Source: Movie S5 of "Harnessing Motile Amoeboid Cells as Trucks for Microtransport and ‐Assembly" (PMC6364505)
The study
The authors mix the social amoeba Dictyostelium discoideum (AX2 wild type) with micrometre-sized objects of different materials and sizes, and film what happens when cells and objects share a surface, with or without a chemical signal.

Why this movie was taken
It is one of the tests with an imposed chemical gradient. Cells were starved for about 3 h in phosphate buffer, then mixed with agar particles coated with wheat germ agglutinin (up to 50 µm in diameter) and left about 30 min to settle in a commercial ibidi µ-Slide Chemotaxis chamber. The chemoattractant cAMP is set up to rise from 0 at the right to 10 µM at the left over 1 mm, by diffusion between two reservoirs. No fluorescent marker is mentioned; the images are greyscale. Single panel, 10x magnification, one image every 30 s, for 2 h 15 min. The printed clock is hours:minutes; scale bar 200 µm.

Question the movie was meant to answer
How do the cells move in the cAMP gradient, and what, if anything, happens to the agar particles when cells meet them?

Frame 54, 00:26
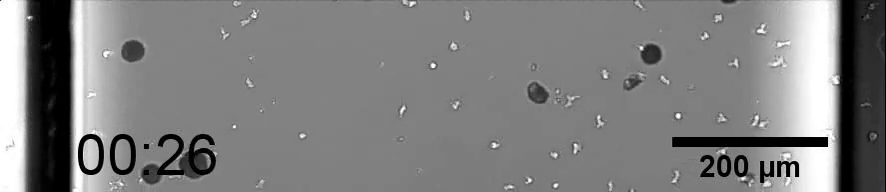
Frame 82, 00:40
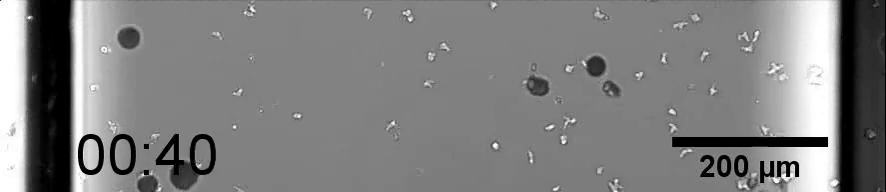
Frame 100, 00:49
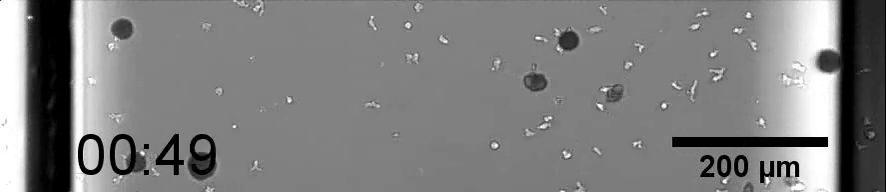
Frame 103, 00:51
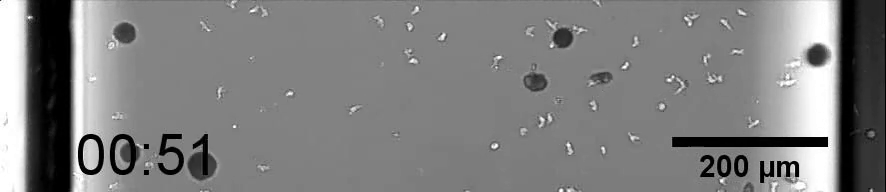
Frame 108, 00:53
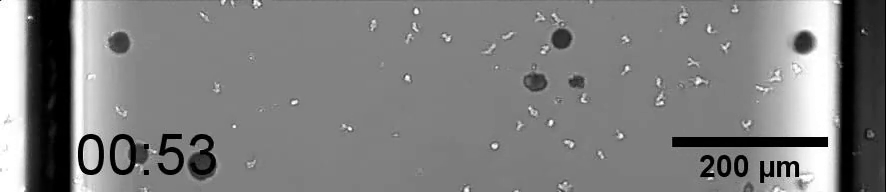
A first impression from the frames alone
Directed crawling appears first far from the source and spreads toward it. In the frames, up-gradient bias shows first on the low-cAMP side (about 00:26-00:40), then mid-field (about 01:00), then near the source (about 01:22). With an imposed 0-10 µM profile, receptor saturation should mask the slope over most of the strip (established knowledge). Cells near the source later becoming directed therefore needs explaining. Candidates are attractant breakdown by the cells that sharpens the gradient locally, receptor maturation, slow gradient set-up, or arrival of already polarised cells from mid-field. The order is visible; the mechanism is inference.

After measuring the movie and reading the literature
Directed crawling spreads up the gradient toward its source
In one movie of amoebae in an imposed cAMP gradient, cells farthest from the source start crawling toward it first and those nearest it about an hour later; the cause was not tested, but breakdown of the signal by the cells is the likeliest.

Starved Dictyostelium crawl between a nominal 10 µM cAMP reservoir (left) and a cAMP-free one (right). The first reader said that upgradient crawling starts far from the source and spreads toward it. In this single movie it does. Cells in the low-cAMP part average more than 3 µm/min toward the source from about 30 min, mid-strip cells from about 45 min, and those nearest the source only after about 90 min. In a test on all long tracks, position predicts velocity most strongly at 60-75 min (rho 0.61, n=48) and no longer at 90-105 min. The fitted front moves at 15 µm/min, 12-20 by bootstrap, and its slope lies far outside the permuted range. A slight low-side bias exists almost from the start.

Two processes are seen. Cells present before 30 min switch on in positional order (22 cells, rho -0.62, or -0.51 by starting position), with exceptions. Near the source, most late directed cells of known origin are incomers: at 75-90 min 7 residents averaged 0.45 µm/min and 4 identified newcomers 9.6, with 11 tracks unassigned. Of 10 residents, 4 switched on, one weakly.

The cause is untested. A fixed linear 0-10 µM profile should saturate receptors over all but the last 100 µm or so in my model. Tweedy and colleagues showed this for the same concentrations and distance: with a non-degradable analogue only low-end cells respond, whereas cells that can degrade cAMP reshape the profile and most of the bridge works. S5 looks like a passage from the first state to the second. Figure S2 labels both reservoirs as cell suspensions, so cells could also lower the source; Methods describe the second as just buffer. Breakdown is my preferred reading, at 58%.

The evidence against matters. A fixed gradient with steadily improving cells fits held-out velocities as well as a free moving front (16.73 against 16.67). These cells had starved only about 3 h, so maturation stays open at 27%. Residents lagged newcomers in all 5 matched pairs, which a local cAMP field alone does not predict, but one resident may be unhealthy.

The source paper shows particle transport and calls the gradient stationary. The moving onset is real and unreported there, but its likely principle is published. Tracking cells with a non-degradable analogue, at two starvation times, would decide.

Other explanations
1. Developmental rise in sensitivity and speed over a fixed linear gradient (about 27%). For: starved only about 3 h plus 30 min; speed rises with time; threshold model ties with the moving front in held-out fits. Climbing cells speeding up (5.6 to 7.5 µm/min, n=39, p=0.002) fits this equally well. Against: the fitted threshold must drop far enough to read a nominal 9 µM background; the low-side advantage is gone by 90-105 min (not a significant reversal, and only 3 cells remain on the far side). Final directionality near the source (0.89, n=5; 0.95, n=2) is high but on few cells.

2. Arrival of already directed cells alone (about 6%; a major contributor near the source). For: a check counts; individual newcomers move 9-15 µm/min, as fast as the front. Against: 22 cells present before 30 min switch on in positional order; incomers still need a cue there.

3. Sustained high cAMP desensitising or delaying cells near the source (about 7%). For: residents lag beside newcomers, 5 of 5 (Wilcoxon p=0.06), one possibly unhealthy. Against: 3 of 10 residents switch on at 83-96 min.

4. Slow gradient set-up (about 2%): diffusion over 1 mm takes minutes at D=444 µm²/s (inference) and fills from the source side.

5. Tracking or illumination artefact (<1%): checks.

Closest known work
Nearest: PMC4794234 (Tweedy 2016, PLoS Biol; opened, chamber, saturation-delay and Methods passages read). Same: Dictyostelium, 0-10 µM cAMP over 1 mm in a bridge chamber; saturation restricts response to the low end unless cAMP is degraded; degradation gives a roughly exponential profile; saturation delays wave formation. Differs: AX3 cells starved to onset of streaming, caffeine, Insall chamber; the text gives a positional velocity profile peaking mid-bridge. I could not see their figures. Left as new: the timed sink-to-source order, its speed, and the resident/newcomer split.

PMC7066204 (opened, passages read): delay while cells lower a saturating attractant; simulates a 0-10 µM linear gradient. Differs: simulations and folate.

PMC4992739 (opened, passages read): single-cell cAMP breakdown model; source of D, Km, Vmax. Differs: no population front.

PMC13061319 (abstract only): macrophages self-generate C5a gradients.

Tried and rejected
Model comparison to separate a moving front from a falling threshold: undecided (the front won 8 of 10 cross-validation repeats, but by 0.05 in error, below the spread between repeats of about 0.15). S6 comparison: unvalidated. A stopping wave behind the front: about four cells move and then stop, too few and possibly unhealthy. Onset order by starting position is weaker than by onset position, since drift before onset inflates the latter. Many near-source tracks have unknown origin because of fragmentation (11 of 22 at 75-90 min).

